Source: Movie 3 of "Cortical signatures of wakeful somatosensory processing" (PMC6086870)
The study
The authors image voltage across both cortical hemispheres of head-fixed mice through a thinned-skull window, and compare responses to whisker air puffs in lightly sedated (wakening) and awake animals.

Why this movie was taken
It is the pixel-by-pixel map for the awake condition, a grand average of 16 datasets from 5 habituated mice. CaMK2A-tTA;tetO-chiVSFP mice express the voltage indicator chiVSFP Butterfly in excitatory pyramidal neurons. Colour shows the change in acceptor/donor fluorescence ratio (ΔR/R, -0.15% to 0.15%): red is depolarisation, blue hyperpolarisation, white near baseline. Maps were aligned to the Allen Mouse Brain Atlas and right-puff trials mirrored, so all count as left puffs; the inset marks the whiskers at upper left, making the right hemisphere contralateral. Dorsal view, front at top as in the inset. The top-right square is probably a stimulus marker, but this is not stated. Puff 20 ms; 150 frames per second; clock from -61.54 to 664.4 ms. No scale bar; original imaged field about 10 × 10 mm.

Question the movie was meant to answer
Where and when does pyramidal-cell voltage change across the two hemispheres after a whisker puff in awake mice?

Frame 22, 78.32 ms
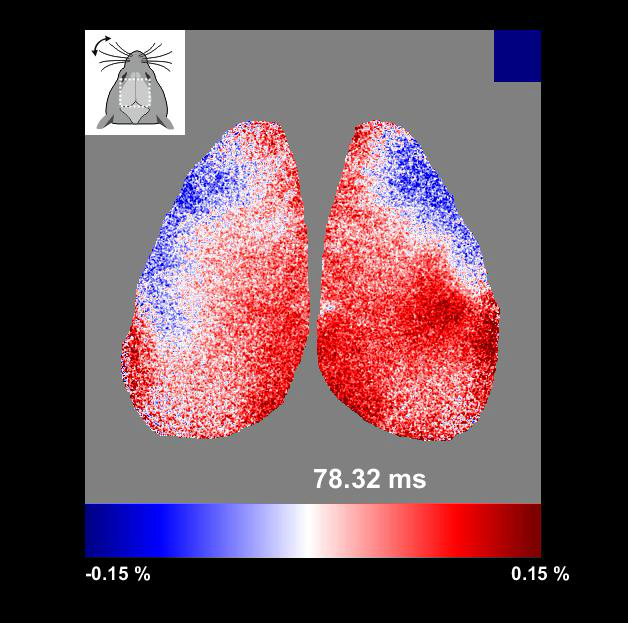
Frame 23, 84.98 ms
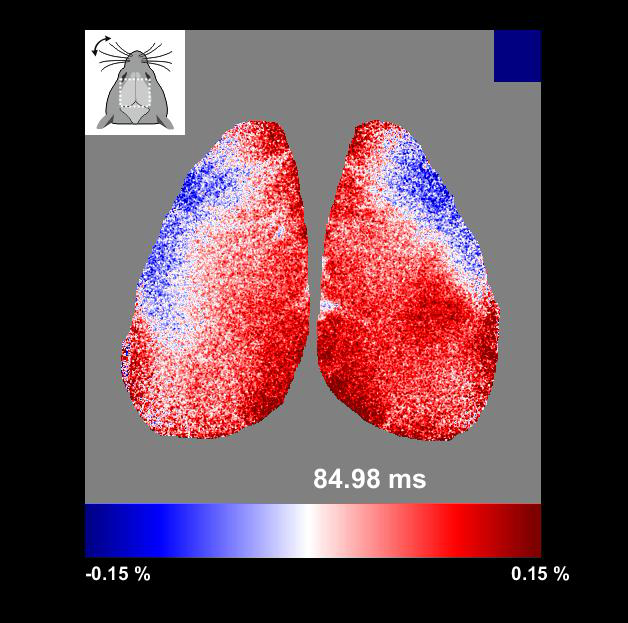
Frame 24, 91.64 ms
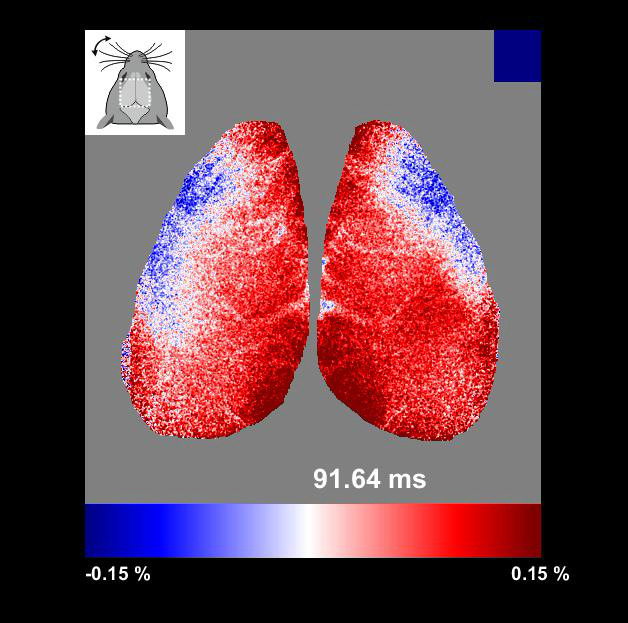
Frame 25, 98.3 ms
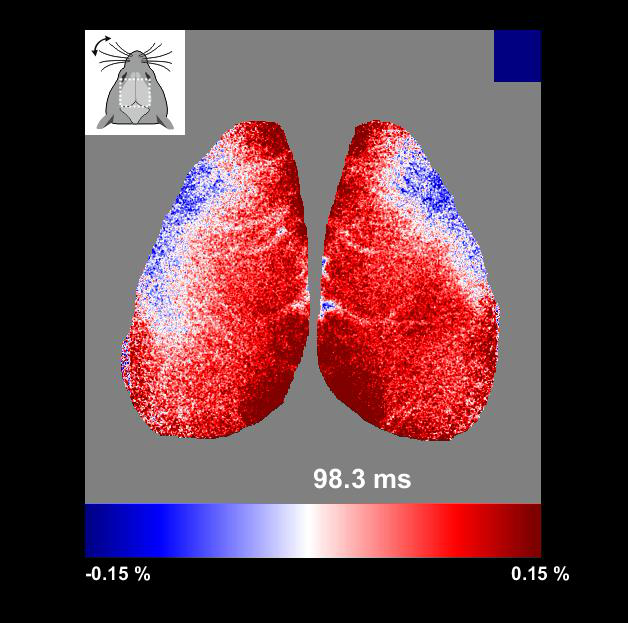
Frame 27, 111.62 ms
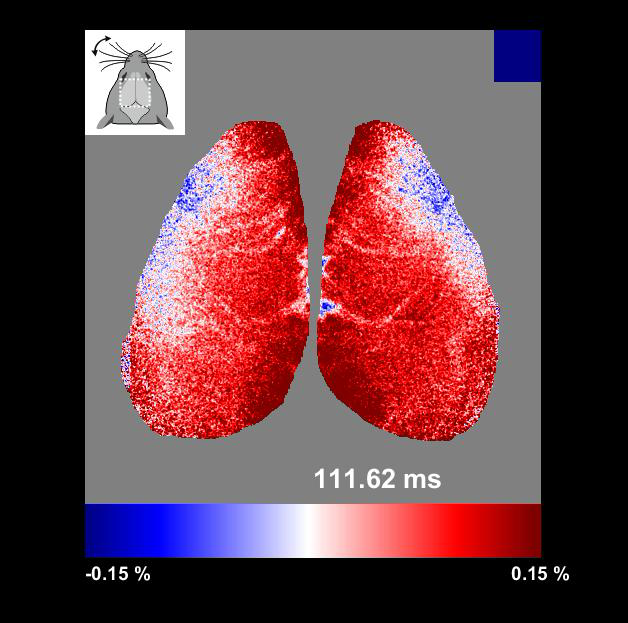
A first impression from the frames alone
The medial undershoot starts at vessel-like structures and then appears in the tissue around them. Frames: the midline notch is near baseline at 78-92 ms and clearly negative by 98 ms, while the cortex around it is still rising. The frontal vessel-like lines turn negative at about 185-205 ms. Broader negative patches then appear around these same places from about 225 ms and merge along the midline by 285-345 ms. Established: a neurovascular response to the puff would normally be too slow for the first change, but body movement can shift the brain or alter venous pressure faster. Inference: a startle-like contraction could change blood volume in the sagittal sinus and bridging veins, imperfectly cancelled by the ratio, followed by a slower tissue component. At least part of the undershoot may then not be neuronal. True hyperpolarisation superimposed on the vessel signal remains possible.

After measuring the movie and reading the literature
Vein-like lines and the late medial dip are separable
After a whisker puff, vein-like lines on the mouse brain show a negative voltage-like signal from about 80 ms that is probably not neuronal, but the later broad negative wave along the midline has a different time course and is missing in sedated mice whose vein-like signal is even stronger, so most of it probably does not spread from the veins.

What cannot be tested comes first: the movies are grand averages of the ratio, so the cause of either signal needs separate donor and acceptor channels, single-mouse maps and still trials.

The first reader saw a midline notch and frontal lines turn negative before the cortex around them, and proposed a vessel signal that continues in tissue. The first half holds. After decoding colour to dR/R, a branching network stands out in both the awake and wakening movies and matches after a small shift. In time windows not used to pick the lines, 10 of 10 awake and 15 of 15 wakening segments lie below their flanks. Pooled, they equal their flanks during the first depolarisation and drop below from 78-85 ms, even while wakening tissue is itself negative. That is hard to get from weaker signal over vessels, though early equality failed in 3 of 10 and 3 of 15 segments. The cross-line profile is a single dip, which argues against sideways shift. Fig S1B shows similar veins, much darker in donor than acceptor, so blood changes need not cancel in the ratio. A vascular residue is my inference.

The second half is not supported as stated. Late medial vessel-free tissue is negative in 20 of 20 blocks awake and 0 of 20 wakening, although the wakening line deficit is nearly twice as large. With position controlled, depth has no relation to vessel distance but a strong one to midline distance. The line deficit peaks near 150 ms, the tissue undershoot near 440 ms.

Some results point the other way. Four of 10 awake segments, and the notch, stay more negative late. The earliest tissue crossings lie beside the frontal lines and spread outward from the notch row, which a midline gradient also gives. There is one movie per state. A small vascular share, or a separate slow blood signal in tissue, therefore remains.

Startle movement is a weak cause, since lines are stronger in sedated mice, described as lacking overt movements at first. A pressure pulse without movement, or out-of-plane motion, remains open.

All main figures and supplement figures S1-S5 were opened; none shows line pixels or the late undershoot, and area maps stop at 132 ms. The nearest paper opened, PMC11209646, already regresses possible blood residue from this kind of ratio. What is left is a visible, timed example, and a warning that medial area averages include vessel pixels.

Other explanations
A. First reader's view: startle-driven blood-volume change in veins, then a slower tissue part of the same process.
For: notch and lines lead, earliest tissue crossings are near them, and body movement can alter draining veins (PMC11931294).
Against: lines are stronger under sedation, described as having no overt movements at first (they return as the drug wears off), and no medial undershoot follows (0 of 20 blocks). A pressure or autonomic pulse not needing movement remains possible. One process about 0.2; a separate slow blood-related tissue part about 0.3.

B. Dilution (vessels hide indicator).
Against: pooled line and flank amplitudes equal at 38-65 ms; lines more negative than negative tissue; notch crosses zero. Weakened by 3 of 10 awake segments not being equal early. About 0.04.

C. Brain shift, defocus or camera misregistration.
For: could be fast.
Against: single-signed profile; hundreds of ms, longer in sedated mice. Averaging mirrored datasets could cancel paired edges, and out-of-plane motion can give single dips. About 0.12.

D. Noise, clipping, display.
Against: pooled z to -30, no repeats, clipping under 2%. Below 0.01.

E. Filter-made late undershoot.
Against: Methods passages read state heartbeat equalisation and ratio, no high-pass; wakening tissue under the same processing stays positive to about 570 ms. About 0.05.

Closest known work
Nearest: PMC11209646 (passages read). Same: VSFP-Butterfly, awake mice, whisker air puffs, gain-equalised ratio; it says the acceptor band is more strongly absorbed by deoxyhaemoglobin and regresses out possible residual haemodynamics. Left as new: a vessel-shaped residue in the ratio timed from about 80 ms, larger under sedation, and its separation from a late medial undershoot. I did not read that paper in full.

PMC11931294 (passages read): early total-haemoglobin drop in draining veins at locomotion onset. Same vessel class and compatible sign; locomotion-triggered, over seconds, reflectance.

PMC12119086 (passages read): stimulus-evoked GFP signals from blood occlusion. Same kind of artefact; single colour, mostly two-photon.

PMC10570354 (passages read): contamination varies with frequency, so one heartbeat gain can leave a residue.

PMC4408844 (passages read): calls ratiometric signals crucial for haemodynamic correction; passages found report no residue.

Carandini 2015 is cited inside a check and was not opened.

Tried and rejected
A Movie 1 line mask used on Movie 3 without alignment gave no useful contrast (line-minus-flank about +10 to -10); the movies are offset about 5 px, so masks were rebuilt within each movie. Masks came from 98-180 ms (main) and 118-350 ms (Movie 1), so peak contrasts there, including the -39 vs -73 comparison, are favoured by selection and differ in window; the held-out segment counts avoid this. Early equality failed in 3 of 10 awake and 3 of 15 wakening segments, including one awake frontal segment at +15. Late decay failed in 4 of 10 awake segments; in wakening, 0 of 15 had decayed by 400-490 ms. The raw link of zero-crossing time to vessel distance (0.26) favoured spread; midline distance was stronger (0.59), and the amplitude-vessel relation vanished with position controlled. I did not run that partial test on crossing time itself. At 400-490 ms depth by vessel distance was -0.137, inside the null (-0.32 to 0.04). Left-right match of lines (0.62, 0.83) is not independent, as mirrored trials are averaged. Red borders beside lines in high-pass maps are filter ringing.

